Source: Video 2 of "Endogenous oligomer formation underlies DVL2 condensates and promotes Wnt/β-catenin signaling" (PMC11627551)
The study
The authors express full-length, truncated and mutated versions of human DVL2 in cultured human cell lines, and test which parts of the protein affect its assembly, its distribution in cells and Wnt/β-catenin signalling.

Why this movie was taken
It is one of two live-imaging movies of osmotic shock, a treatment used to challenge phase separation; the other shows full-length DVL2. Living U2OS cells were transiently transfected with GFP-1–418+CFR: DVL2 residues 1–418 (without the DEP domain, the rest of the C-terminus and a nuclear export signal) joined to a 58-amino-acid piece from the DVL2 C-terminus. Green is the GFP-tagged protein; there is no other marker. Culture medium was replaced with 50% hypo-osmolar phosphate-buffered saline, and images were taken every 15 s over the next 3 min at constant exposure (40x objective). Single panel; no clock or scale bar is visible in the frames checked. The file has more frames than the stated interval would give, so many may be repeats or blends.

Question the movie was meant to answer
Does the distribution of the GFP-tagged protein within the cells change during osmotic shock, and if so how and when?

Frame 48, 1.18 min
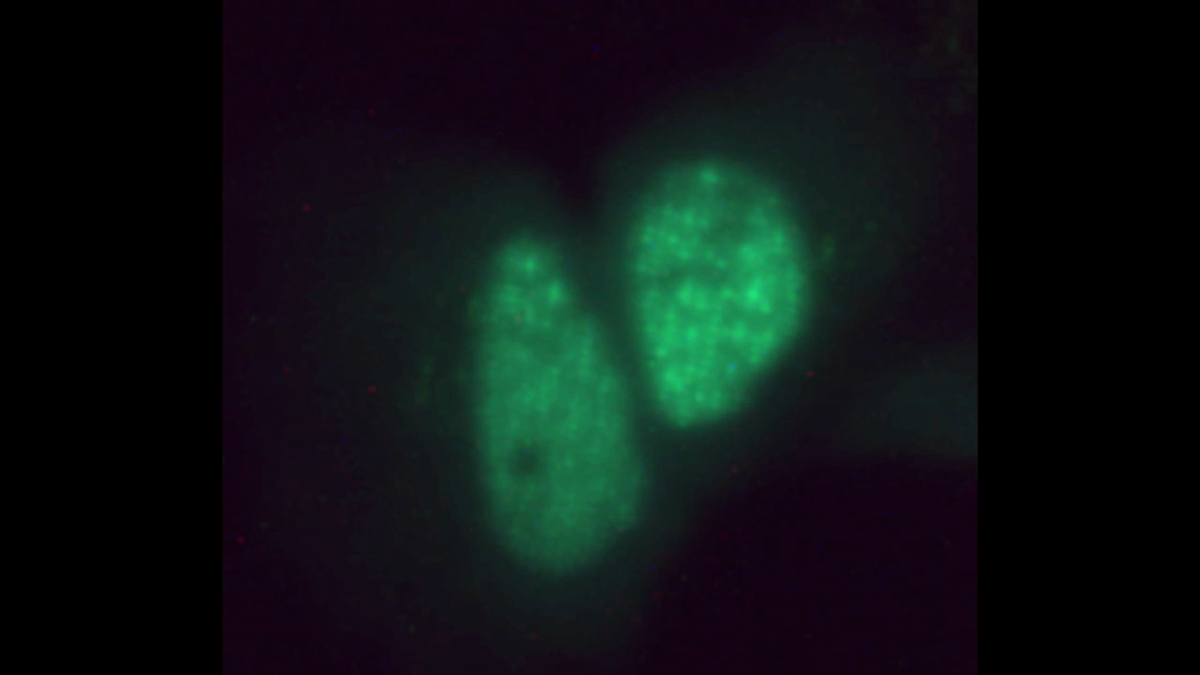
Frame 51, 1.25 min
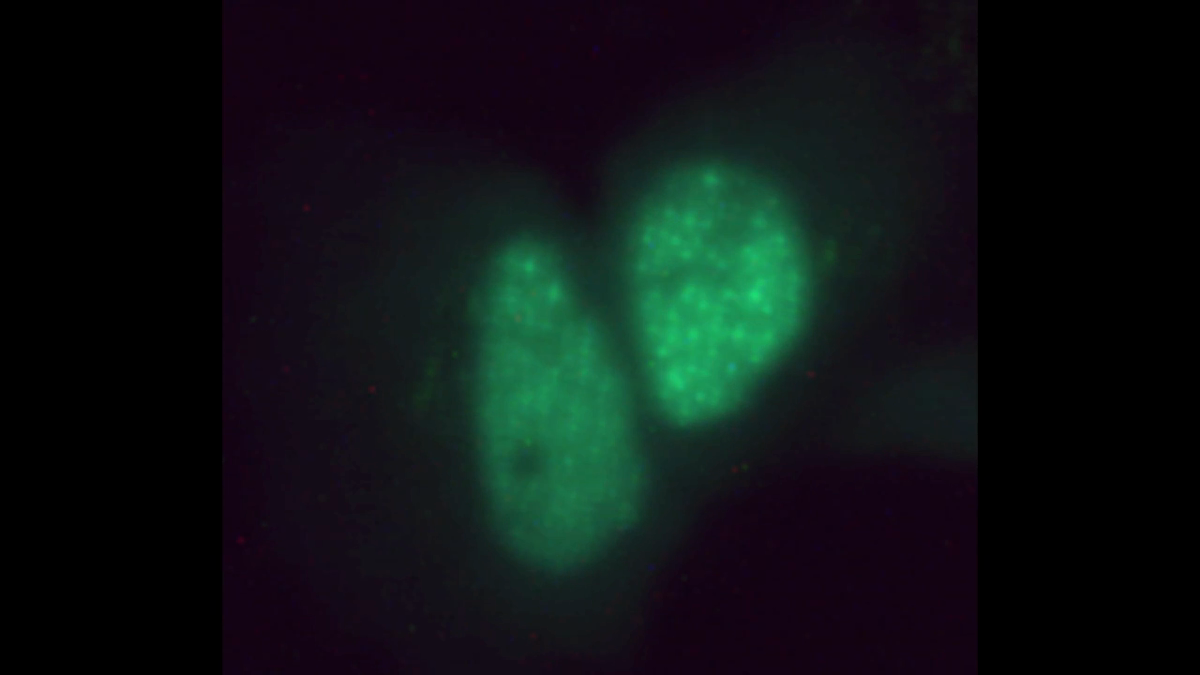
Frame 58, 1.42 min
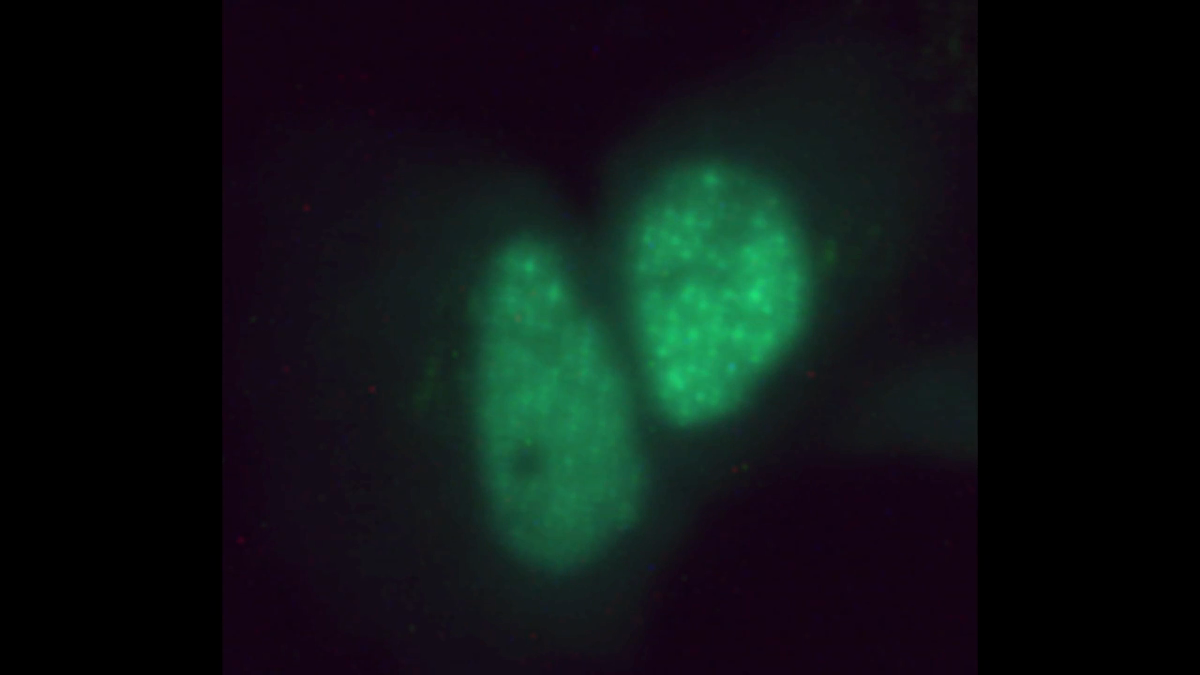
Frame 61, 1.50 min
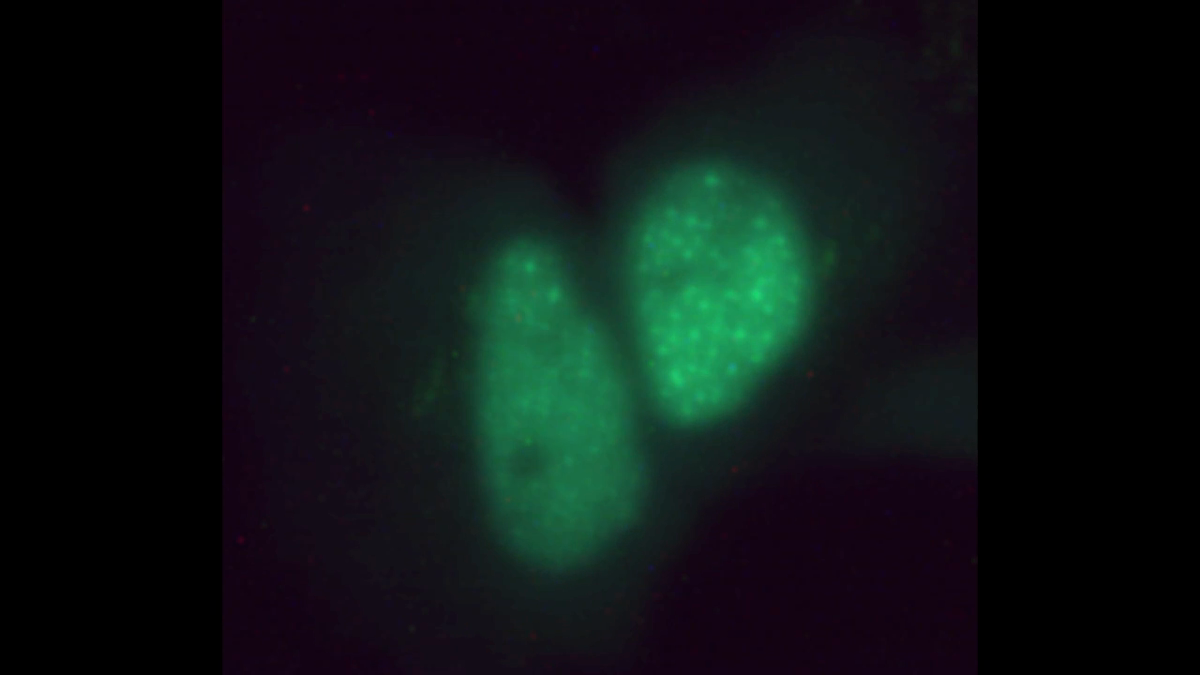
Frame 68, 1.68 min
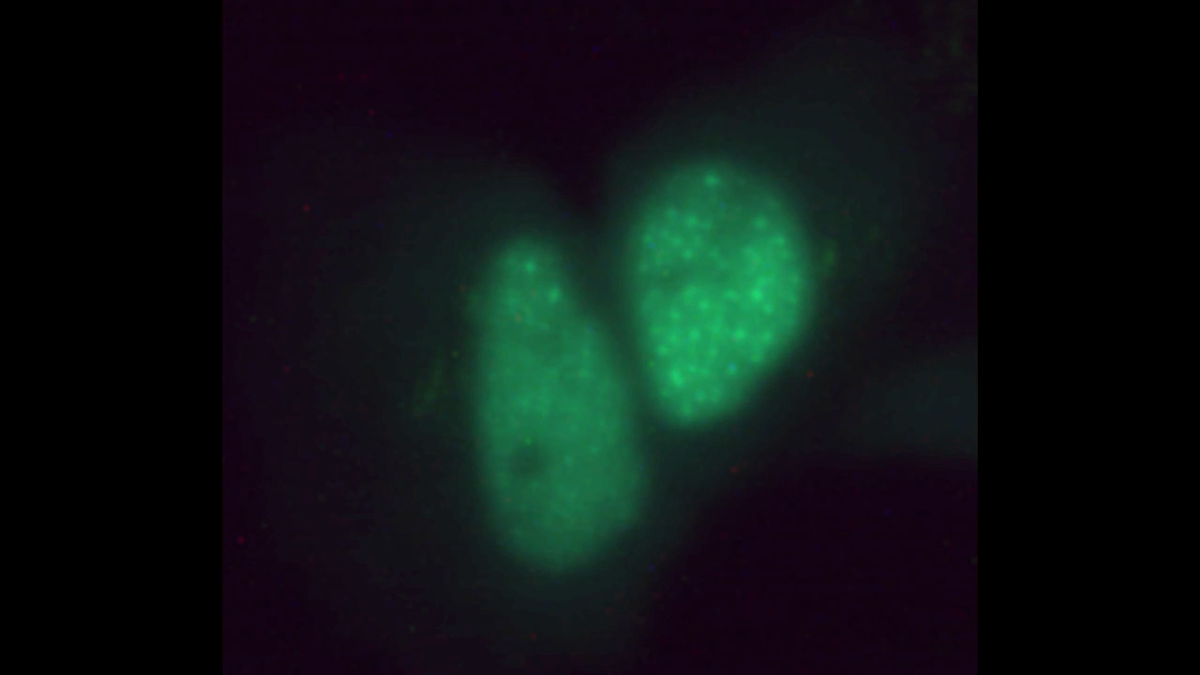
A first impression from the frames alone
Fine specks appear about 1 min after the collapse and do not seem to inherit the starting condensate sites. Dozens of small, rounded, well-spaced specks stand out from 1.0 to 1.5 min, keep their places for several exposures and then fade. The earlier analysis could not match them to starting condensates better than chance, unlike the two tip spots in the longer nucleus. If that holds, they may be small clusters that formed or were trapped at new nuclear sites during redistribution, not remnants of the original condensates. Against regrowth, their contrast never rises; they become visible mainly because the mottling smooths. A different nuclear level coming into view would also give unmatched positions.

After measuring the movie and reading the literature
Late nuclear specks lie on the original droplets
In the two nuclei filmed, the fine specks that seem to appear about a minute after the shock line up with the starting droplets far better than chance, and the droplets' apparent loss and return is best explained by a focus shift when the medium was changed.

GFP-1-418+CFR begins as many bright droplets in each of two nuclei. One exposure after hypo-osmotic shock the nuclei look mottled; about a minute into the movie fine specks stand out and then fade. Are these new clusters at new sites?

What could not be tested comes first: the movie has one plane and no focus record, so the cause of the mottling is inferred. The positions of the specks are measured.

The specks are real. They recur over several of the 13 distinct exposures and mostly move with the nucleus. They are clearer in the rounder nucleus but present in both.

Their positions are largely old. Both nuclei move and change shape, so a map with scaling and shear was fitted. In the rounder nucleus 39 of 60 specks and in the longer 42 of 60 then pair with a starting droplet within 5 px. Random patterns given the same fitting freedom reach 37% and 41% on average, at most 42% and 52%. Held-out specks support this in the best exposure of each nucleus, less at later ones, and not at exposure 8 of the longer nucleus. About a third of specks stay unmatched.

Why did droplets seem to vanish? Averaged around starting sites, exposure 1 shows four lobes 10-12 px away, alike in both nuclei, that close into a point over the next exposures. They appear even when only nuclear outlines are used for alignment. A blur learned from one nucleus predicts the other's mottle (r 0.72-0.75, null maximum 0.24), and bright isolated spots visibly broaden and narrow again. Protein spreading in two separate nuclei is unlikely to share one oriented shape; a lens out of focus would produce it. The favoured reading is a focus shift at medium exchange that partly corrected itself while droplets dissolved.

Evidence against it: nuclear edges stay sharp and the nucleolar hole is sharper at exposure 1, so the plane must have moved rather than everything blurred; Video 1 shows a field jump and broadened nuclear dots at the same step, but no lobes and no refocusing. Some real redistribution at exposure 1 also remains possible.

The speck contrast at old sites rises from 2.0% to 3.9% in the rounder nucleus, contrary to the first reader. Refocusing explains it; brief regain of protein cannot be excluded.

The paper reports dissolution only. Figure 6C uses a mottled image at 30 s and skips the speck interval. Its 3-min conclusion, counted in fixed cells, stands; the early images of this movie should not be used for kinetics or for a nuclear network. The nearest paper opened, on MxA condensates, shows true regrowth, later and in new structures. The finding as stated is not supported.

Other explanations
1. New clusters at new nuclear sites: against, alignment in 2 of 2 nuclei above refitted controls. The unmatched third may be noise, map error, another depth or, for a few, new sites. As the account of most specks 0.03.
2. Another nuclear level with unrelated dots: against, same alignment. 0.04.
3. Protein really spread around each droplet and partly re-condensed on cores at the same sites: positions cannot exclude it; against, one shared lobed shape and orientation in two nuclei points to optics. 0.08.
4. Protein filling spaces between chromatin at exposure 1: the cross-nucleus blur explains about half of the variance (r squared 0.52-0.56), so a contribution remains possible. 0.15 as a contributor, not as the main cause.
5. Static marks, compression or frame blending: against for most, specks move with the nucleus and recur in separate exposures; 15-22% barely move. 0.03 as the main cause.

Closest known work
PMC11627551 (source, opened): same movie, reported as dissolution. Nearest other paper opened: PMC9655878 (passages): GFP-MxA condensates disassemble in 1-3 min of hypotonic medium and reassemble spontaneously into new structures after 7-15 min; same kind of treatment, but cytoplasmic, later and true regrowth. Abstract only: PMC8649806 (defocused beads used to follow cell volume in osmotic shock), PMC10607852 (imaging pitfalls for condensates), PMC13392045 (photobodies at fixed seeding sites). What is left as new is only a caution about the 15-60 s images of this movie; no new biology.

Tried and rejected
Shifted-pattern chance level (about 11%) replaced by the refitted null (37-41%). Speck contrast tracked from specks chosen at exposure 5 is biased to peak there; replaced by unselected sites. Gaussian fits to the tip spots failed at exposures 1-2. Nucleolar-hole tracking failed after exposure 4. Four-lobe amplitude exceeded its exposure-0 value and is not a protein mass. Observed/simulated contrast slopes of 1.2 to 0.4 and 1.7 to 0.4 (exposures 1-8) hint at gradual loss after 15 s, but the fitted blur changes, and simulated contrast is about half the observed at exposure 1, so the kinetics are not claimed. The kernel regression gave a filled shape rather than a hollow ring because of smoothing.

